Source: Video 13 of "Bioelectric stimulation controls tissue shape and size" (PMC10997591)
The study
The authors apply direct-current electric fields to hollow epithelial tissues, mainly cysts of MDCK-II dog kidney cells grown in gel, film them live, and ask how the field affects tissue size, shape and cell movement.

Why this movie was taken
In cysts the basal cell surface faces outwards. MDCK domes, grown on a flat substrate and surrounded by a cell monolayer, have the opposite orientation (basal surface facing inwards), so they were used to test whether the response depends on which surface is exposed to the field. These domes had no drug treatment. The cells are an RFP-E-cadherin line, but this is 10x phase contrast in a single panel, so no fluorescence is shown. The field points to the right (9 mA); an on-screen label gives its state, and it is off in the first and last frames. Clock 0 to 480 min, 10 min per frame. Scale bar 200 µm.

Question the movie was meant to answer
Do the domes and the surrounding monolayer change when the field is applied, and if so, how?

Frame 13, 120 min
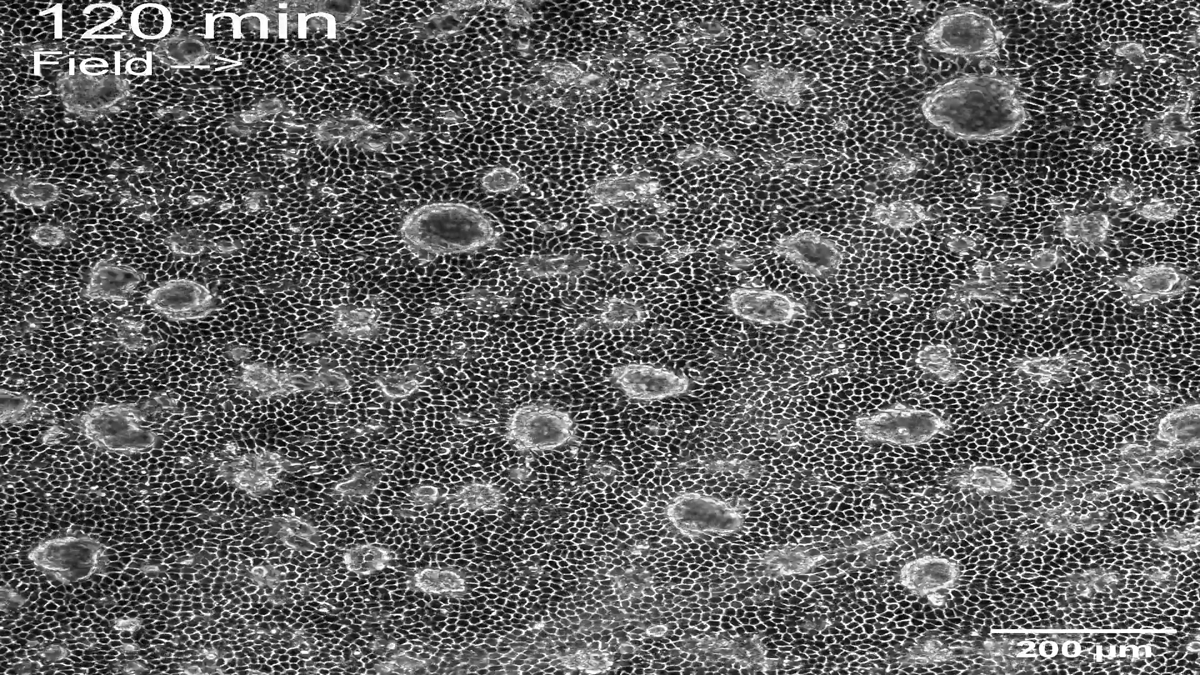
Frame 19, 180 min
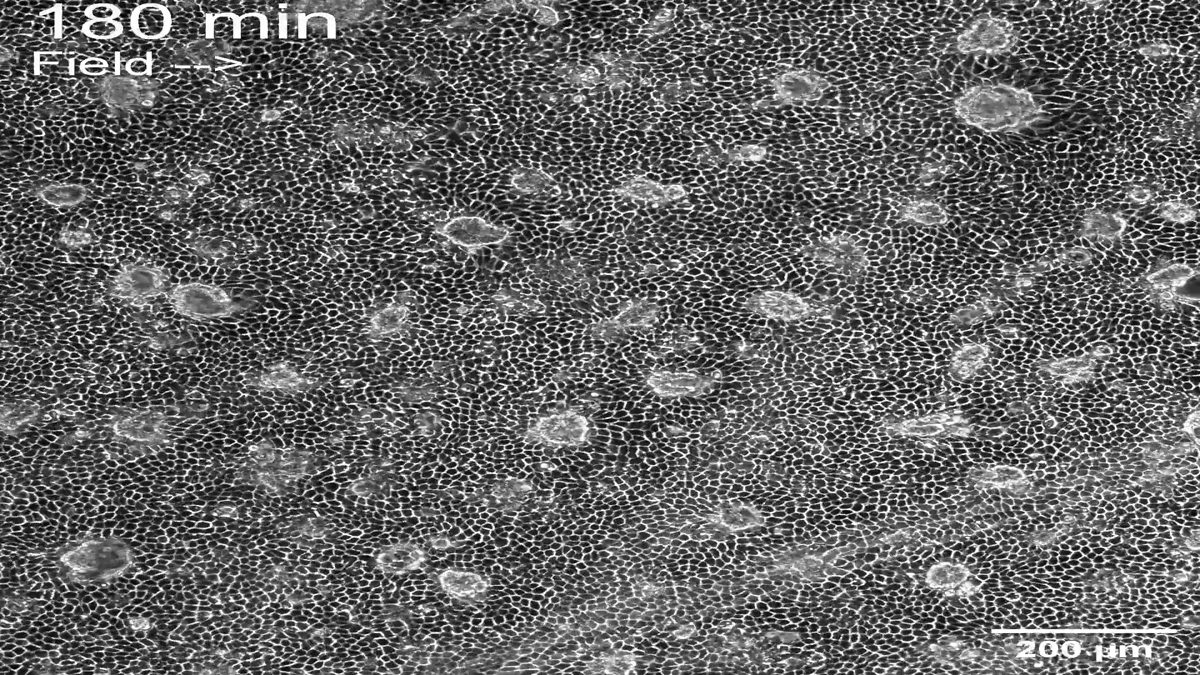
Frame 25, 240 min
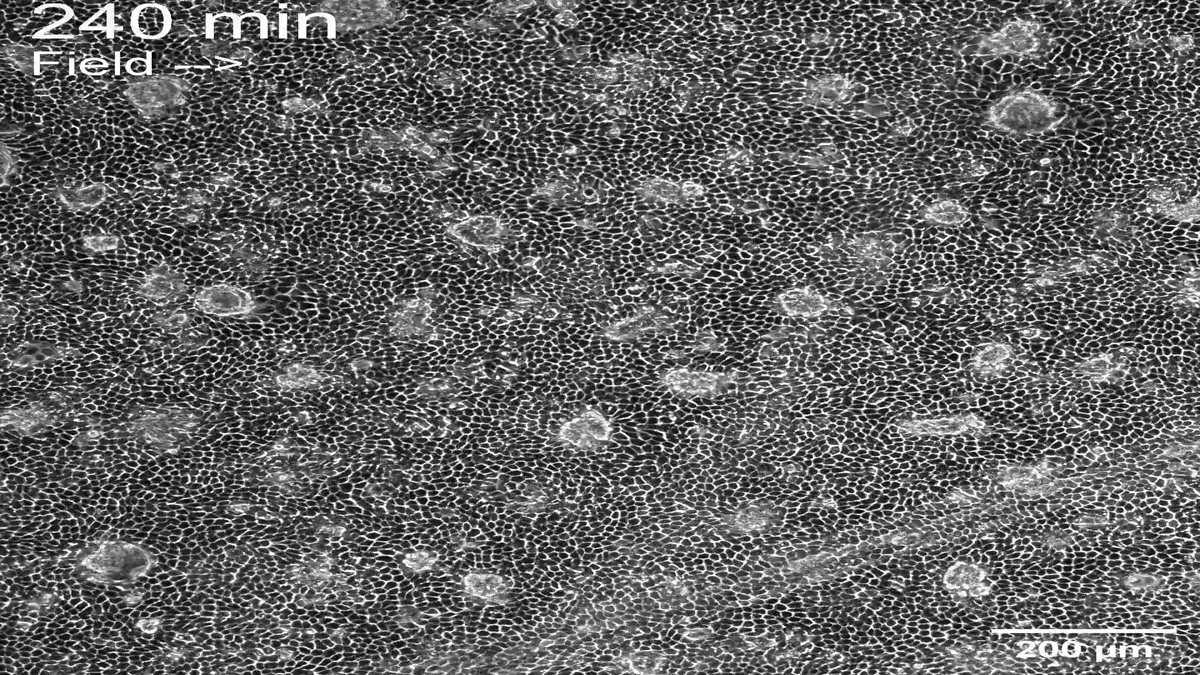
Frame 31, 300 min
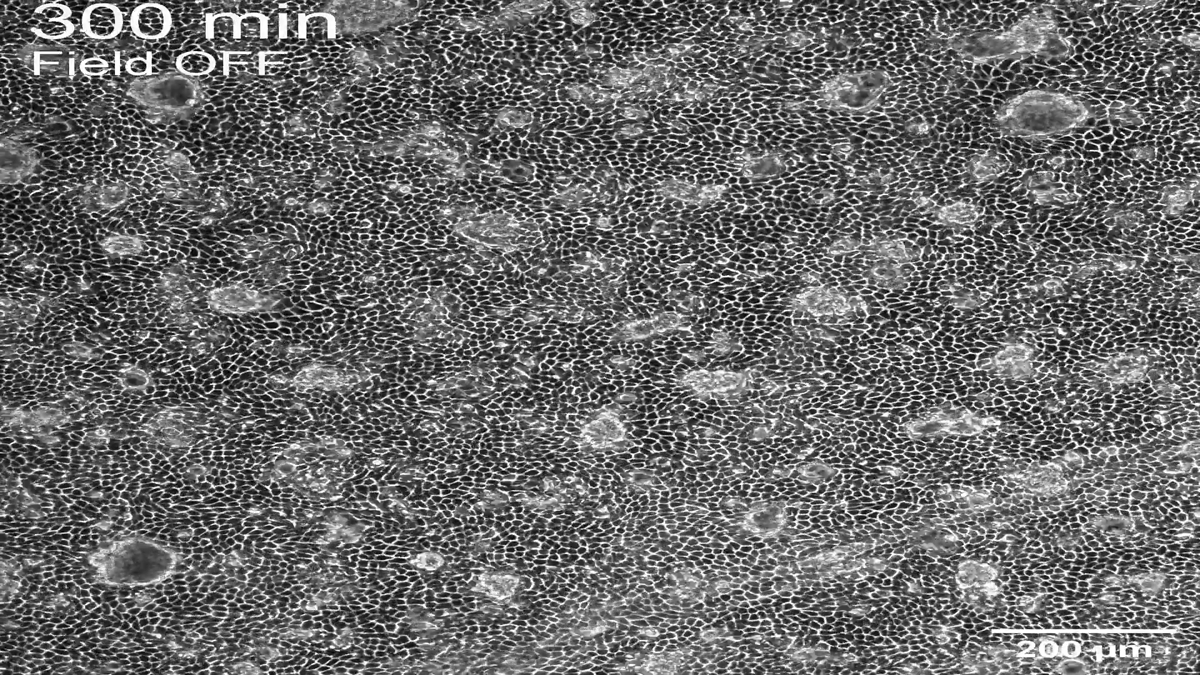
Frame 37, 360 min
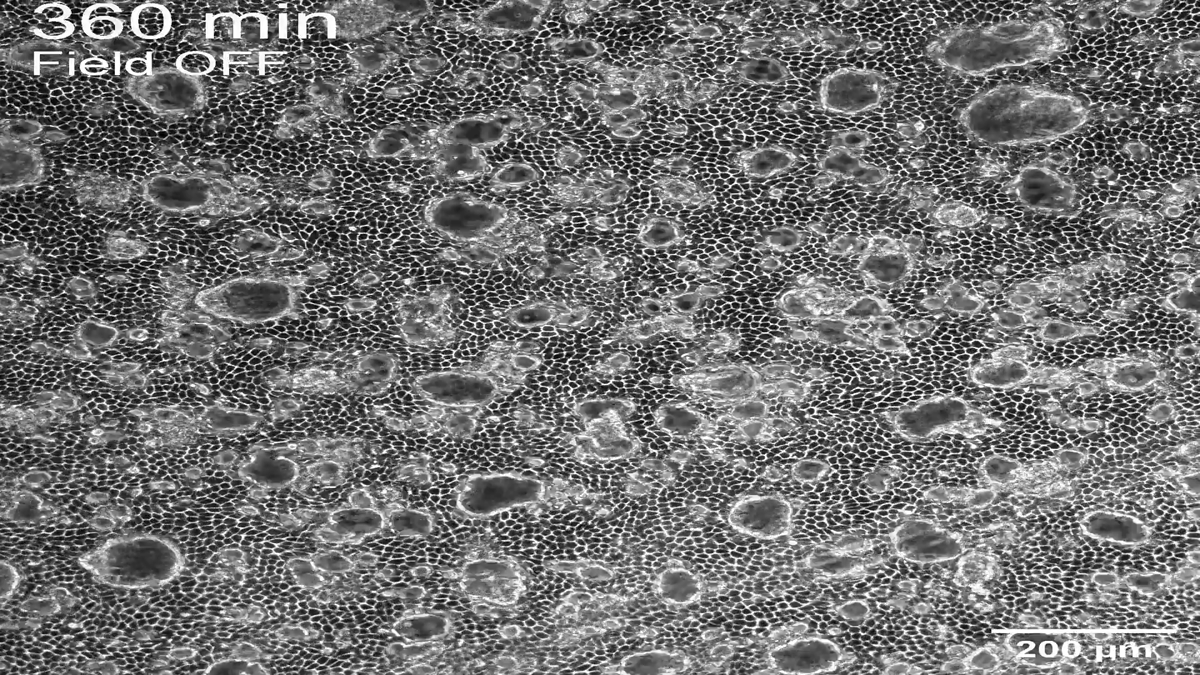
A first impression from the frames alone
The taut pocket switches ends: downfield while the field drains the dome, upfield when it refills. Under the field, the lower-right dome crumples at its upfield end while a dark, taut pocket survives at its downfield end (frames 16-18). The same remnant, carried with the sheet, starts to refill at its upfield end around frames 29-32 and expands there until frame 37, while its downfield end stays puckered. The largest dome bulges toward its downfield side in frames 14-16, then gains its new smooth pocket on the upfield side in frames 35-37. A dome at the right edge also holds a dark pocket at its downfield end around frames 16-19. The notes treat each pocket as a local event. Together they suggest that roof tension or rim adhesion is polarised along the field and that this polarity relaxes or reverses as migration fades. Migrating cells may compress or reattach the upfield rim and peel the downfield one, with stored strain easing upfield detachment afterwards. A direct electrical effect on the two sides of a dome could give the same pattern. Few domes show it clearly.

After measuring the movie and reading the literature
Some draining blisters keep fluid in front
When an electric field makes a kidney-cell sheet crawl sideways, some of the fluid blisters under it (17 of 33 tracked, against 3 the other way) keep their darkest, smoothest part toward the front as they drain, but the claimed switch to the rear on refilling is seen in only 4 of 15 blisters.

The tests that would settle the cause (reversed field on domes, draining with migration blocked, height and traction at the rims) cannot be run on these movies, and the refill half of the claim came out against it.

MDCK domes are blisters of fluid under an attached sheet. Here a rightward field makes the sheet crawl right and the domes drain; with the field off they refill. The first reader proposed that the last taut pocket lies downfield during draining and upfield on refilling.

The refill half fails as a rule. The two named domes do refill upfield, but only 4 of 15 scorable remnants did so in crops flipped at random, and 11 of 15 went the other way. Two large domes at left plainly refill downfield, and the population offset is zero.

The draining half holds in a modest form. The lower-right dome crumples all over, then regains a smooth pocket downfield while its upfield end becomes a crumpled tail. Across tracked domes the darkest part of the roof lies downfield in 17 of 33 and upfield in 3 of 33 during frames 13-19 (p=0.0037), and 12 v 6 of 27 in frames 20-30 (p=0.029). There is no such bias before the field, in its first 50 minutes, or late after it. All 8 scorable draining domes in flipped crops agreed, but 24 of 32 could not be scored. The offset is about 3% of dome width. Corrected for 14 tests, the first p value is borderline and the second is not significant; one cross-field value was p=0.036; and an earlier metric gave the same sign without significance (p=0.21 and 0.065).

The front of one dome moved at about 7 px per frame, faster than the sheet ahead at mostly 4-5. A second did so briefly, then fell back. This suggests the front rim lifts, but lifting is not seen directly. The proposed rear compression is not supported: cells ahead of these two domes moved slightly faster than cells behind.

Migration is my best guess for the cause because the bias appears as the sheet reaches speed. But domes are also emptier by then, and a direct electrical effect on a dome's two sides is not excluded.

The source paper reports deflation with strong electrotaxis and a boundary-stress hypothesis, with one dome in Supplementary Fig. 19. It is the nearest paper I opened; the passages found do not say which end drains. What is left as new is a small draining bias in one movie.

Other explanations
1. Direct electrical effect on the two sides of a dome: same sign expected. The missing bias in frames 8-12 argues only weakly against it, because domes were still full then and a pocket could not yet stand out. Not excluded; about 25%.
2. Chance, shared domes across epochs, or choice of metric: third metric tried, borderline after correction, and the second metric is not significant. Against: 8 of 8 hidden-flip scores agree. About 20%. For refill reversal, selection is the leading explanation.
3. Existing creases or debris: no field-axis bias before the field, and the lower-right dome's debris lay at the end where the pocket formed. About 6% for draining; a plausible cause of varied refilling, untested.
4. Optical or shading artefact: flat-fielded, and pre- and post-field frames are null. About 4%. The version without flat-fielding showed a bias before the field too.

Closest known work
Nearest opened: PMC10997591 (source): same domes, deflation and boundary-stress hypothesis. Left as new: only that the smooth pocket tends to lie downfield in draining domes.
PMC8962779 (opened by passages): stimulated sheets show edge-specific responses and apparent elastic recoil of non-leading edges; no dome passage was returned.
PMC10690596 (opened by keyword, a check, no match for collapse, deflation, asymmetry or buckling): dome cell stiffness by AFM.
Not opened, abstracts only: PMC6398478 (contractile detachment of MDCK from curved walls); PMC6934680 (fluid pressure in domes); PMC10356837 (travelling blisters in MoS2, analogy only).
Searches covered open titles and abstracts only and found no report of polarised dome draining.

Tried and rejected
Dark-region segmentation without flat-fielding: caught monolayer patches and gave a positive bias before the field. Crumple-width metric: right sign under field, not significant. Refill reversal as a rule: rejected. Rear compression: not supported by local sheet speeds at two domes. Two script errors gave no results. Movies 14 and 15 unsuitable.
Needed but not possible: reversed field on domes, draining with migration blocked, dome height, rim traction. Also not done, no calls left: automatic rim tracking in all domes, a second blinded scorer, randomly rotated crops.

